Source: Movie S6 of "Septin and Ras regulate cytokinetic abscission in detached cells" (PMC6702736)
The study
The authors collect mitotic cells by shake-off from three human fibroblast lines: BJ (hTERT-immortalized, non-transformed), BJ-LT (also expressing SV40 large T antigen) and BJ-LT-Ras (large T plus oncogenic HRas). They culture them attached to fibronectin or in suspension and examine how cytokinesis proceeds and what happens to the cells afterwards.

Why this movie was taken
It follows a BJ-LT-Ras cell under non-adherent conditions, for comparison with the other lines and with attached cells. Non-adherent cells were filmed in ultra-low attachment wells in medium with 1.2% methylcellulose. It is a single panel of transmitted light (phase contrast in the methods, called bright field in the figure legend), with no fluorescent marker. The printed clock, apparently h:mm:ss, runs from 0:02:19 to 2:08:20 over 61 frames, about 2 min apart on average. Its exact offset from cell isolation is not stated. Scale bar 5 µm.

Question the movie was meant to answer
How do the shape and the boundary of a mitotic BJ-LT-Ras cell change over time without attachment, and how far does division proceed?

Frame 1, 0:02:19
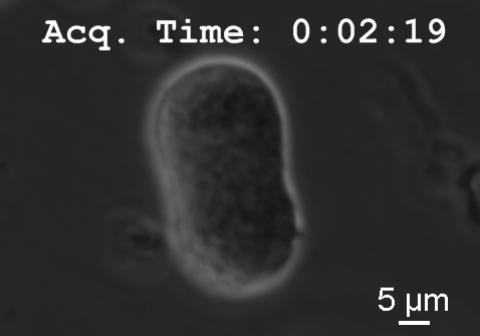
This is a single transformed human fibroblast, carrying SV40 large T and oncogenic HRas, dividing in suspension with nothing to grip. In animal cells generally, the spindle pulls the sister chromosomes apart in anaphase, and its midzone and astral microtubules activate RhoA at the equator. RhoA drives formin-built actin and myosin II to assemble a contractile ring, which draws the membrane in to a thin bridge around the midbody. ESCRT-III later cuts that bridge. Adhesion can help in two ways. Respread daughters pull on the bridge until it thins or ruptures (PMC5823655), and integrin signalling through FAK and Src lets CEP55 recruit the ESCRT machinery; non-transformed BJ fibroblasts in suspension still furrow but lack that recruitment (PMC5058720). Here both inputs are missing unless oncogenic Ras replaces the signal, so the movie tests how far the cell can take division alone, and whether the poles stay stable while the equator contracts.

The cell has probably entered anaphase and is just starting to furrow. It has lost the round metaphase shape and is about 39 µm long and 21 µm wide, with two rounded poles and a shallow inward bend of the flank near mid-length. The cytoplasm is still continuous between the two halves. The boundary is mostly smooth, with no large blebs, so the polar cortex appears to be holding against internal pressure. Chromosomes cannot be resolved without a marker, so the stage is inferred from shape.

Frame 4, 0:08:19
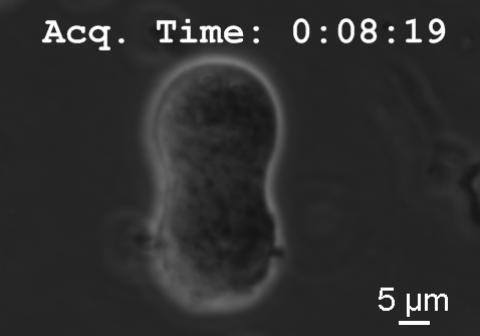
The contractile ring is now drawing in the equator from both sides, which supports the earlier reading of furrow onset. The first flank to bend deepens steadily, and the opposite flank becomes clearly concave only toward the end, so ingression starts lopsided and then evens out. Such asymmetry is common in other animal cells, probably because actomyosin builds up earlier, or the midzone lies closer, on one side.

Ingression is still slow: the waist narrows only from about 18 to 17 µm in six minutes while the cell lengthens from about 39 to 41 µm. Anaphase B spindle elongation and cytoplasm displaced toward the poles could both contribute. The distal half also swings into line with the other, so the cell becomes a straighter, nearly symmetric dumbbell.

Both poles stay rounded without large blebs, so the polar cortex is still containing the pressure. The cell can therefore start furrowing without traction, but the halves remain broadly continuous, and this says nothing yet about completion.

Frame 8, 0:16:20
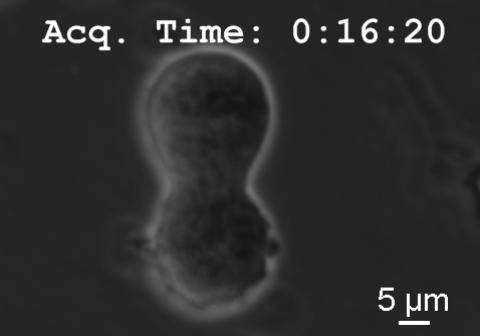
The contractile ring keeps constricting without any traction, narrowing the waist from about 17 to 13 µm. The furrow also focuses: the broad concavity on the leading flank tightens into a sharp notch, and the opposite flank is now clearly bent in. This fits actomyosin concentrating into a narrow equatorial band, probably held in place by RhoA signalling from the midzone, though neither is labelled.

The cell lengthens from about 41 to 44 µm, and both halves round up at similar widths. Cytoplasm squeezed out of the equator and continued anaphase B elongation could both account for this. Both poles still contain the pressure. The half beyond the notch has a slightly uneven edge, where a dark spur on one flank has become a knob about 2 µm across, but no large blebs form.

Ingression has sped up to roughly 0.5 µm/min, from less than half that before. It does not look blocked by detachment: non-transformed BJ fibroblasts in suspension also ingress, their furrows averaging about 15 µm at isolation and 5 µm an hour later, against 2 µm when attached (PMC5058720). The halves still share a wide neck.

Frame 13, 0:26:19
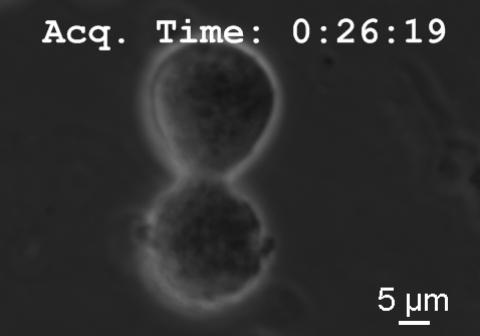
The contractile ring keeps closing without traction, taking the waist from about 13 to 8 µm at a fairly steady 0.5 µm/min. Both flanks are now sharply notched, so the early lopsidedness has largely evened out and tension probably acts around the whole equator. The ring shows no sign of stalling or regressing.

The cell body stays about 44 µm long, so it has stopped lengthening measurably while the furrow keeps closing. Constriction by the ring therefore does not depend on further elongation of the whole cell. The dark, granular cytoplasm now forms two masses with a paler neck between them. This probably reflects thinning and organelles pushed out of the equator as the midzone is compacted, although the phase halo also brightens a narrow neck.

One daughter is nearly spherical and the other tapers toward the furrow. Neither grows large blebs, so both polar cortices are still containing the pressure. The neck remains too wide to be a mature midbody bridge.

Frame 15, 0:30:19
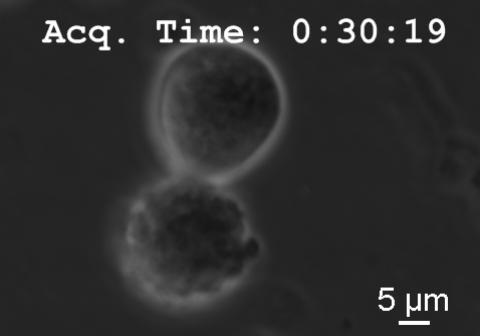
The contractile ring appears to have closed only a little further, from about 8 to 6-7 µm, so constriction may be slowing. The halo across the neck makes its true width uncertain. The earlier daughter-to-daughter taper is fading as the smoother half rounds up toward the furrow, and the two halves pivot by roughly 10° about the neck. This suggests the neck is becoming a flexible hinge, though nothing here shows that the daughters have separated.

The clearer change is in the cortex of one daughter. Its outline becomes scalloped from 0:28:20, and a pale, bright-rimmed pocket about 3 µm wide develops on one flank. It could be a bleb, formed where membrane detached from weakened cortex and organelle-poor cytosol filled it. However, it appears exactly where a small particle had lain against the cell since about 0:08:19, and that particle is no longer seen separately, so overlap or a reaction to contact is as likely. The dark knob on the opposite flank persists and moves with the cell; it could be an older protrusion or attached material. The sister stays smooth, so the scalloping is local, and the earlier picture of two equally stable poles no longer holds.

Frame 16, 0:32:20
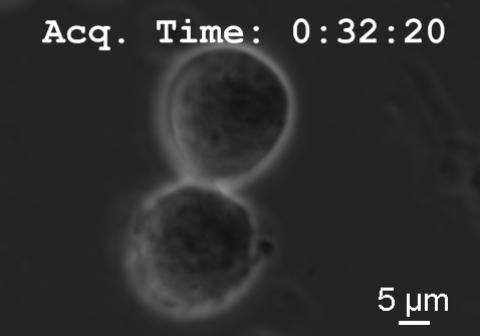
The neck is probably nearing full ingression, with the ring now compacting the midzone between the daughters. The grey cytoplasm that linked them at 0:30:19 is replaced by a continuous bright band, and the smoother daughter's dark contents end at a rounded edge above it. Overlapping halos from two rounded cells pressed together could hide a thin bridge, so neck width can no longer be measured and abscission cannot be claimed. The daughters still touch and shift together, as expected if they remain tethered without traction to separate them.

The other daughter's outline is changing quickly. Its separate pale pocket is much less distinct, and the edge facing the furrow becomes smoother. A bleb there may have been partly retracted as actomyosin reassembled beneath it, though rotation or a focus shift could contribute. The broad pale rim along that flank is weak evidence of bulging cortex: the smoother daughter has one of the same width on the same side, as the undivided cell did, so it is mainly a phase-contrast effect. The dark knob now sits slightly clear of the dense cytoplasm, still at the cell's edge, which fits a surface protrusion or attached material.

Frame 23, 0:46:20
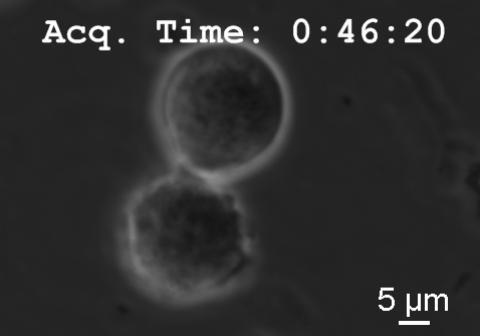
The daughters hold their deep furrow for 14 minutes without visibly separating or merging back, so division has probably passed from ring constriction to a bridge stage. The smoother daughter loses its taper toward the neck and becomes nearly spherical, with its edge now traceable across most of the contact. This fits cortical tension rounding a cell whose remaining connection is small. The bright band no longer spans the whole contact: from 0:40:19 a grey wedge of the sister reaches up to that edge on one side, and could be the bridge's base or simply overlap between the cells. In attached BJ fibroblasts cytokinesis takes 2-3 hours to finish (PMC5058720), so persistent contact here is not evidence of failure.

The sister's cortex stays restless but contained, as small bumps come and go along one flank. The dark knob there flattens from 0:42:20 and is lost as a distinct feature by 0:46:20, when a dark crease lies nearby; retraction, rotation or defocus could explain this.

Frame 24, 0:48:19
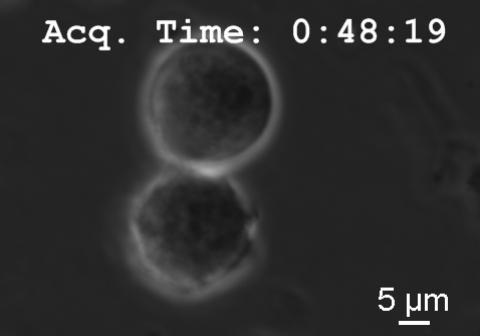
The daughters are swivelling about their contact without moving apart, which supports a small, flexible tether rather than a broad neck. Their common axis turns by roughly 7° in two minutes, while their centres stay about 22 µm apart. With no substrate to pull on, the turn probably comes from drift in the medium or from the restless sister's cortex pushing at the contact.

The grey wedge of the sister beside the contact is no longer distinct, and a bright band now runs across the whole junction. Because it went as the cells turned, overlap now seems likelier than a bridge base, though cortical retraction is possible. That halo could still hide a thin bridge, so abscission remains unproven.

The smoother daughter stays spherical. The sister's furrow-facing edge has smoothed, while a small dark bump stands out on its flank. Its cortical activity therefore continues away from the furrow, without large blebs; rotation may contribute to this shift.

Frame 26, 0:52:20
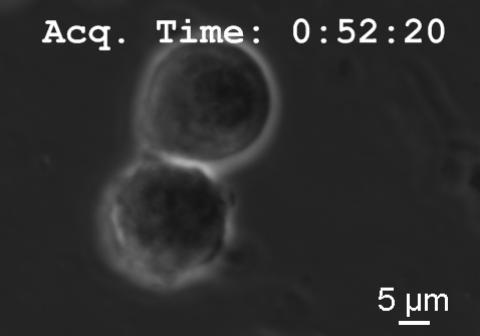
The daughters swing back about their contact, turning roughly 11° in four minutes against the direction of the previous turn, which still fits a small, flexible tether. A reversal is easier to explain by a passive rocking motion in the medium than by one cell steadily pushing the other. Their centres draw in from about 22 to 20 µm, so they are pressed more closely together. The sister's small flank bump ends up closer to the junction, so the pair is probably bending at the contact rather than turning as one rigid body, unless the bump itself moved.

The contact also broadens. The sister's edge now follows the smoother daughter's curve, and a pale margin of that daughter reaches toward the sister at one end of the junction. Cortical deformation, cell-cell adhesion or simple overlap could explain this. A bridge is possible there but not resolved, and nothing shows furrow regression.

The sister's far pole becomes slightly angular, and a blurred dark body lies just off its flank at 0:52:20. It could be an out-of-focus protrusion or debris; no large discrete bleb forms in focus.

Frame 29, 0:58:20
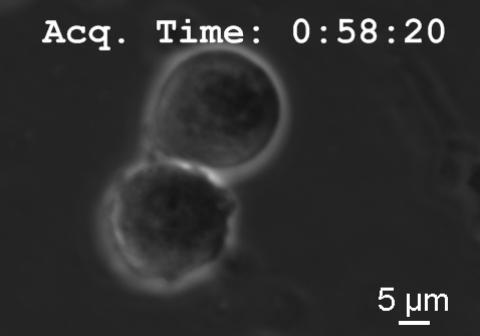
The daughters remain held together without parting or merging, and their swivelling has nearly stopped. Their axis turns only about another 5° in six minutes, with centres still about 20 µm apart. The pair has probably settled at a broad contact, with cell-cell adhesion or a residual bridge resisting further turning.

At one end of that contact, a small grey strand persists between the sister and the tapered margin of the smoother daughter. Its persistence makes a bridge there somewhat more plausible, though membrane overlap could look the same. Elsewhere the bright seam becomes wavy and then splits in two by 0:58:20, probably because the sister's edge presses locally against its neighbour; a second link is possible but unproven. Abscission remains undecided.

The sister's far pole becomes somewhat rounder, though a focus shift could contribute. Its small flank bump persists, so cortical unrest is still contained rather than gone. A blurred dark body stays beside the flank below focus or above it.

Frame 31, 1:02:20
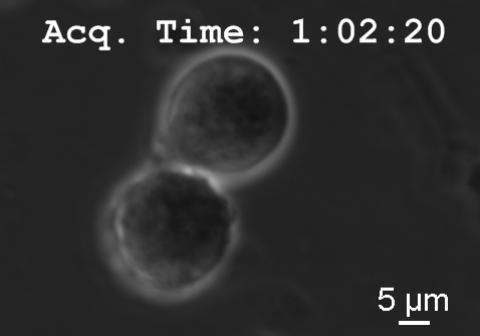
The restless sister is regaining an even cortex while the pair stays tethered. Its flank bump briefly stands out at 1:00:20 and is no longer distinct by 1:02:20, and the indented edge near its far pole fills out, leaving a nearly circular dark body. Actomyosin has probably reassembled under the loosened membrane and pulled it in, although a tilt or focus shift could also hide a small bump.

The daughters' centres stay about 20-21 µm apart and their axis turns only some 2-3°, so they neither separate nor merge. The grey strand persists at the end of the contact, and the smoother daughter keeps a teardrop taper pointing into it. That taper favours a residual bridge under slight tension over chance overlap, but no midbody is resolved. The seam's two bright patches partly rejoin, which weakens the case for a second link there. Abscission remains undecided.

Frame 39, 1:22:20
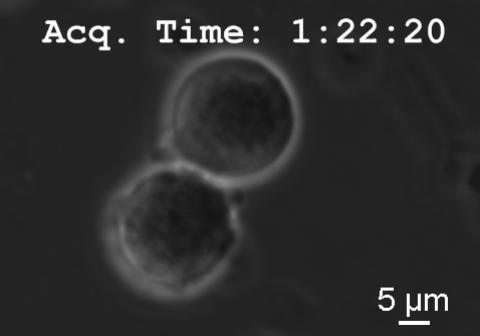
The daughters stay together for another 20 minutes without separating or merging, so the deep furrow is stable even though traction is absent. Their centres remain about 20 µm apart and their axis hardly turns. The seam becomes smoother and more continuous, probably because both cortices have settled against each other.

The smoother daughter's broad taper shrinks between 1:08:20 and 1:14:20 to a compact point, tipped by a small pale knob, that then stays put beside the grey material. Its cortex may have rounded up around a slack bridge or a patch of adhesion. No break is visible, so this does not show that a link was cut.

The sister's cortical recovery was only temporary: its flank becomes scalloped by 1:04:19 and small irregularities keep recurring there. From 1:08:20 a dark bead about 1.5-2 µm across appears beside the opposite end of the contact and recurs at the same place through 1:22:20, sharpening and fading with focus. A feature that lasts 14 minutes is less like an ordinary bleb, which usually retracts within 1-2 minutes (PMC4632591). It may be a stable protrusion, attached debris or a midbody remnant, but nothing identifies it. No large bleb forms.

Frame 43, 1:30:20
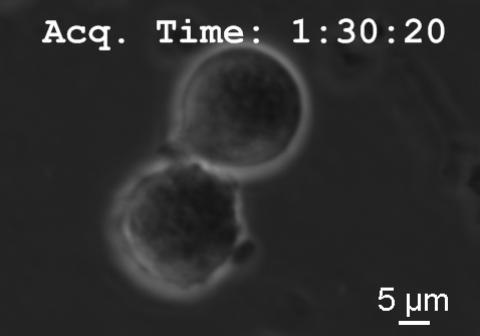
A second bead-like protrusion appears on the sister's flank while the pair stays tethered. A small flank bump becomes a knob by 1:26:20, then a dark bead about 3 µm across by 1:28:20, slightly elongated at 1:30:20. That fast growth at one site fits pressure-driven outflow through locally weakened cortex. Yet a dark knob projected from a similar distance along this flank until about 0:42:20, and a blurred dark body lay beside it near 1:00:00, so an older protrusion or attached fragment coming back into focus is as likely. It is not the bead beside the contact that has moved, because both are visible at 1:26:20. The contact bead is lost by 1:28:20 after about 18 minutes, through retraction or defocus.

The smoother daughter keeps its compact point beside the grey material, sharpest at 1:26:20-1:28:20; a residual bridge or local adhesion probably still holds that corner. The daughters' centres stay about 21 µm apart, with no furrow regression, so abscission remains undecided.

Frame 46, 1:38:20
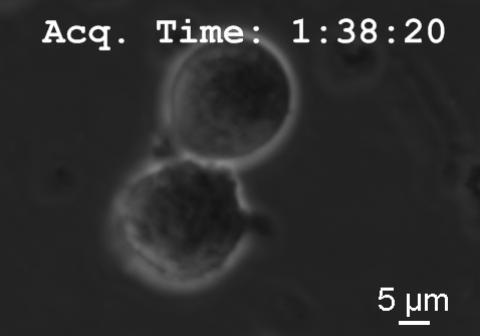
The two daughters remain pressed together, but the smoother one has released the corner that pointed toward the grey material. Its point is still clear at 1:32:19, blunter at 1:36:20, and replaced by a nearly round edge at 1:38:20, with a small, two-lobed knob of grey material left outside. Its cortex may have rounded up as a link slackened or was cut, or a slight roll may have hidden the point, so abscission remains unproven.

The sister's flank bead ends up only about 8° closer to the junction, while the pair's axis turns about 7°, so most of its apparent shift is the pair turning together. The centres stay about 20-22 µm apart, with no furrow regression.

The bead now projects farther on a narrow base. Having lasted over 10 minutes, it is less like an ordinary bleb, which usually retracts within 1-2 minutes (PMC4632591); a stalled bleb, stable protrusion or attached fragment is possible.

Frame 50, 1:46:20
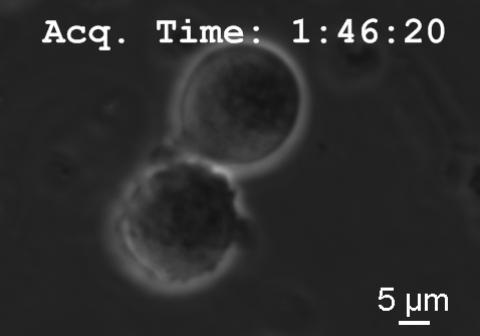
The daughters stay tethered, and the smoother one is drawn back toward the grey material beside the contact. Its nearly round edge at 1:38:20 tapers again by 1:40:20 and keeps a blunt point there through 1:46:20. That release was therefore temporary and does not support a cut link. A corner that relaxes and re-forms fits a persistent flexible bridge or adhesion under varying tension, though slight rolling could also hide and expose it. The centres remain about 22-23 µm apart and the axis turns only about 6°, with no furrow regression.

The sister's bead keeps its narrow base through 1:42:20, then shortens and blurs, and by 1:46:20 only a low, dark bump lies against the flank. Actomyosin may be pulling in a stalled bleb, which would argue against a stable protrusion, but rotation out of focus is equally possible. The flank between bead and contact becomes finely scalloped, so cortical unrest continues without a large bleb.

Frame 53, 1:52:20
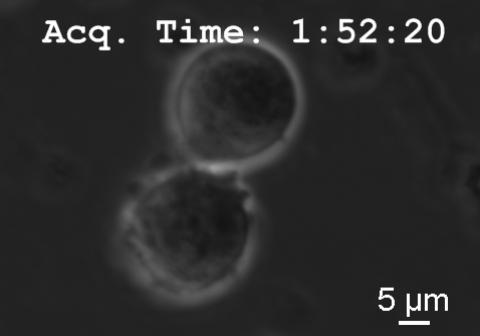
The sister probably rolls at the contact between 1:50:20 and 1:52:20, bringing a different part of its restless cortex into view. Its dark flank bump is still distinct at 1:48:20 and 1:50:20, so the retraction suggested at 1:46:20 was premature. By 1:52:20 the bump is gone, a smooth halo covers its site, and small dark bumps with a bright spot appear nearer the junction. The outer flank also becomes irregular. These changes coincide with a turn of the pair's axis by roughly 10° since 1:48:20, which favours rotation, though bleb retraction with new blebbing, or a focus shift, could contribute.

The smoother daughter rounds up again at its tapered corner, leaving the grey material beside the sister. The release at 1:38:20 reversed, so this is not evidence of a cut bridge. The centres remain about 22-24 µm apart and the bright seam persists, so the daughters neither separate nor merge, and abscission stays undecided.

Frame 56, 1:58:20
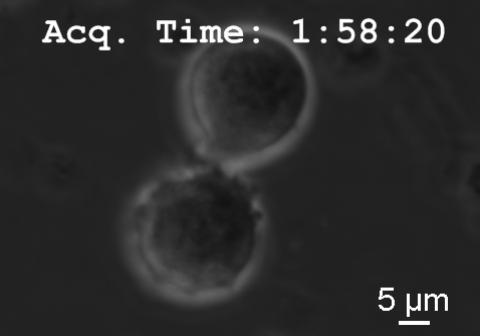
The daughters are probably peeling back to a small connection, which makes the remaining bridge more plausible. Their bright seam shortens from about 7-8 to 3-4 µm, and by 1:58:20 a narrow grey path, some 3-4 µm across, interrupts it where the smoother daughter again tapers toward the sister. The release at 1:52:20 has therefore reversed, like the earlier one. The dark grey material lies beside this path rather than in it, so it is probably not the bridge itself. The centres move from about 23 to 24 µm apart, so the cells are slightly farther apart. Cortical rounding could reduce their contact and put the link under tension, but a tilt or focus shift could also expose it. No midbody or break is resolved, so this is neither proven abscission nor furrow regression.

The sister's cortex remains restless: a dark bump appears farther along its flank at 1:56:20, and a smaller one lies nearer the junction at 1:58:20. It may be a retracting bleb or the earlier bead rolling back into view. No large bleb forms.

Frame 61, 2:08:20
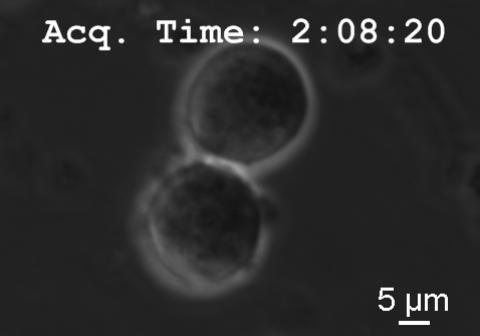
The daughters stay linked by a narrow junction for eight minutes, then settle back into a broad contact, so the peeling described at 1:58:20 was not lasting progress toward separation. Through 2:06:20 the smoother daughter keeps a teardrop taper into the sister, and the centres reach about 25 µm apart, more than the 22 µm of two round daughters just touching, as a bridge or local adhesion under tension would produce. By 2:08:20 that daughter is round again, a continuous bright seam has returned and the centres are only about 21 µm apart. The link may have recoiled and drawn the cells together, but rolling or tilting could also hide the narrow path and shorten the apparent spacing.

The sister's flank stays finely beaded until 2:06:20, and at 2:02:19-2:04:20 a blurred dark bead also projects from it, about as far from the junction as the bead seen from 1:28:20. It is probably the same structure passing in and out of focus. At 2:08:20 the flank looks smoother, with one blurred dark bump nearer the junction; the abrupt change favours rotation over cortical recovery.

The movie therefore ends about 95 minutes after near-full ingression: the ring closed far without traction and no regression is seen, but neither is separation. Abscission remains unresolved.

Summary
The contractile ring of this suspended BJ-LT-Ras fibroblast probably closed the furrow using the cell's own cortex, with no substrate to pull on. At 0:02:19 the cell was elongated, with one flank bending inward. The furrow began lopsided and slow, then drew in both flanks at about 0.5 µm/min, narrowing the waist from about 18 µm to 13 µm by 0:16:20 and 8 µm by 0:26:19. Lengthening stopped near 0:16:20, at about 44 µm, so later closure did not require it. By 0:32:20 the daughters were two rounded bodies, and ingression was probably near complete.

For the remaining 95 minutes they rocked to and fro (0:46:20-0:52:20), pressed together with centres 20-22 µm apart, and from about 1:38:20 drew slowly apart to about 25 µm, narrowing their contact (1:58:20-2:06:20). They then closed up again to 21 µm at 2:08:20, neither separating nor merging. A thin bridge or cell-cell adhesion could hold them. One daughter's cortex stayed mostly smooth, while the other's became scalloped by 0:30:19 and repeatedly showed small bumps and beads. RhoA-driven actomyosin contraction and ESCRT-III abscission are known from other work; neither was labelled here. In non-transformed BJ fibroblasts, furrowing does not need adhesion, but ESCRT recruitment to the midbody depends on integrin-FAK-Src signalling (PMC5058720), so the late step is where Ras would have to substitute.

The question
The movie answers partly. Without attachment, the cell changes from an elongated body (0:02:19) to a dumbbell (0:16:20) and then to two rounded daughters in contact (0:32:20-2:08:20). Its boundary starts mostly smooth; one daughter's then becomes irregular (0:30:19, 1:38:20), without large blebs overwhelming division. Furrowing therefore reaches deep, apparently near-full ingression, with no visible regression. Whether division finishes is not shown: halos hide any bridge, no midbody or cut is resolved, and the daughters still touch at 2:08:20.

Companion movies give context, one cell each. A non-transformed BJ cell in suspension kept a shallower waist over its first two hours. A second suspended BJ-LT-Ras pair stayed together for five hours, its waist looking shallow and deep by turns, as a rolling doublet might. An attached BJ-LT-Ras pair stretched its bridge until it was gone by 2:20. A BJ-LT-Ras pair replated after three hours in suspension moved apart with no visible bridge, which makes completion in suspension plausible but does not show it for this cell. Single examples cannot show what Ras or lost adhesion contributes.

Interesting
1. The daughters' cortices behave differently: one is scalloped from 0:30:19 onward, its sister mostly smooth. Unequal actomyosin or membrane-cortex attachment could explain this. I am fairly sure of the difference, but not its cause: focus and tilt contribute, and the broad pale rim is shared by both daughters and is mainly optical. Test: image F-actin, myosin II and phospho-ezrin in 3D across many pairs.

2. The smoother daughter's margin repeatedly tapers into the contact and rounds up (rounded at 1:38:20, 1:52:20 and 2:08:20; tapered between). At 1:58:20-2:06:20 the taper leads into the sister by a narrow path with the centres farther apart than two touching spheres. This could be a flexible bridge under varying tension, or local adhesion; the dark grey material lies beside the path and is probably not the bridge. Confidence is moderate for the shape cycle, low for the bridge. Test: label membrane, tubulin and CHMP4B, then check cytoplasmic exchange by photoactivation and laser-cut any bridge to look for recoil.

3. A bead on the restless sister appears within minutes (1:26:20-1:28:20), persists to 1:50:20 and probably reappears at 2:02:19-2:04:20 at a similar distance from the junction. An earlier knob (until about 0:42:20) sat at a similar place. It could be a stalled bleb, stable protrusion or attached fragment moving in and out of focus. Ordinary blebs retract within 1-2 minutes (PMC4632591), so I think a longer-lived structure likelier; confidence is low. Test: 3D membrane and actin imaging, with myosin inhibition after furrowing.

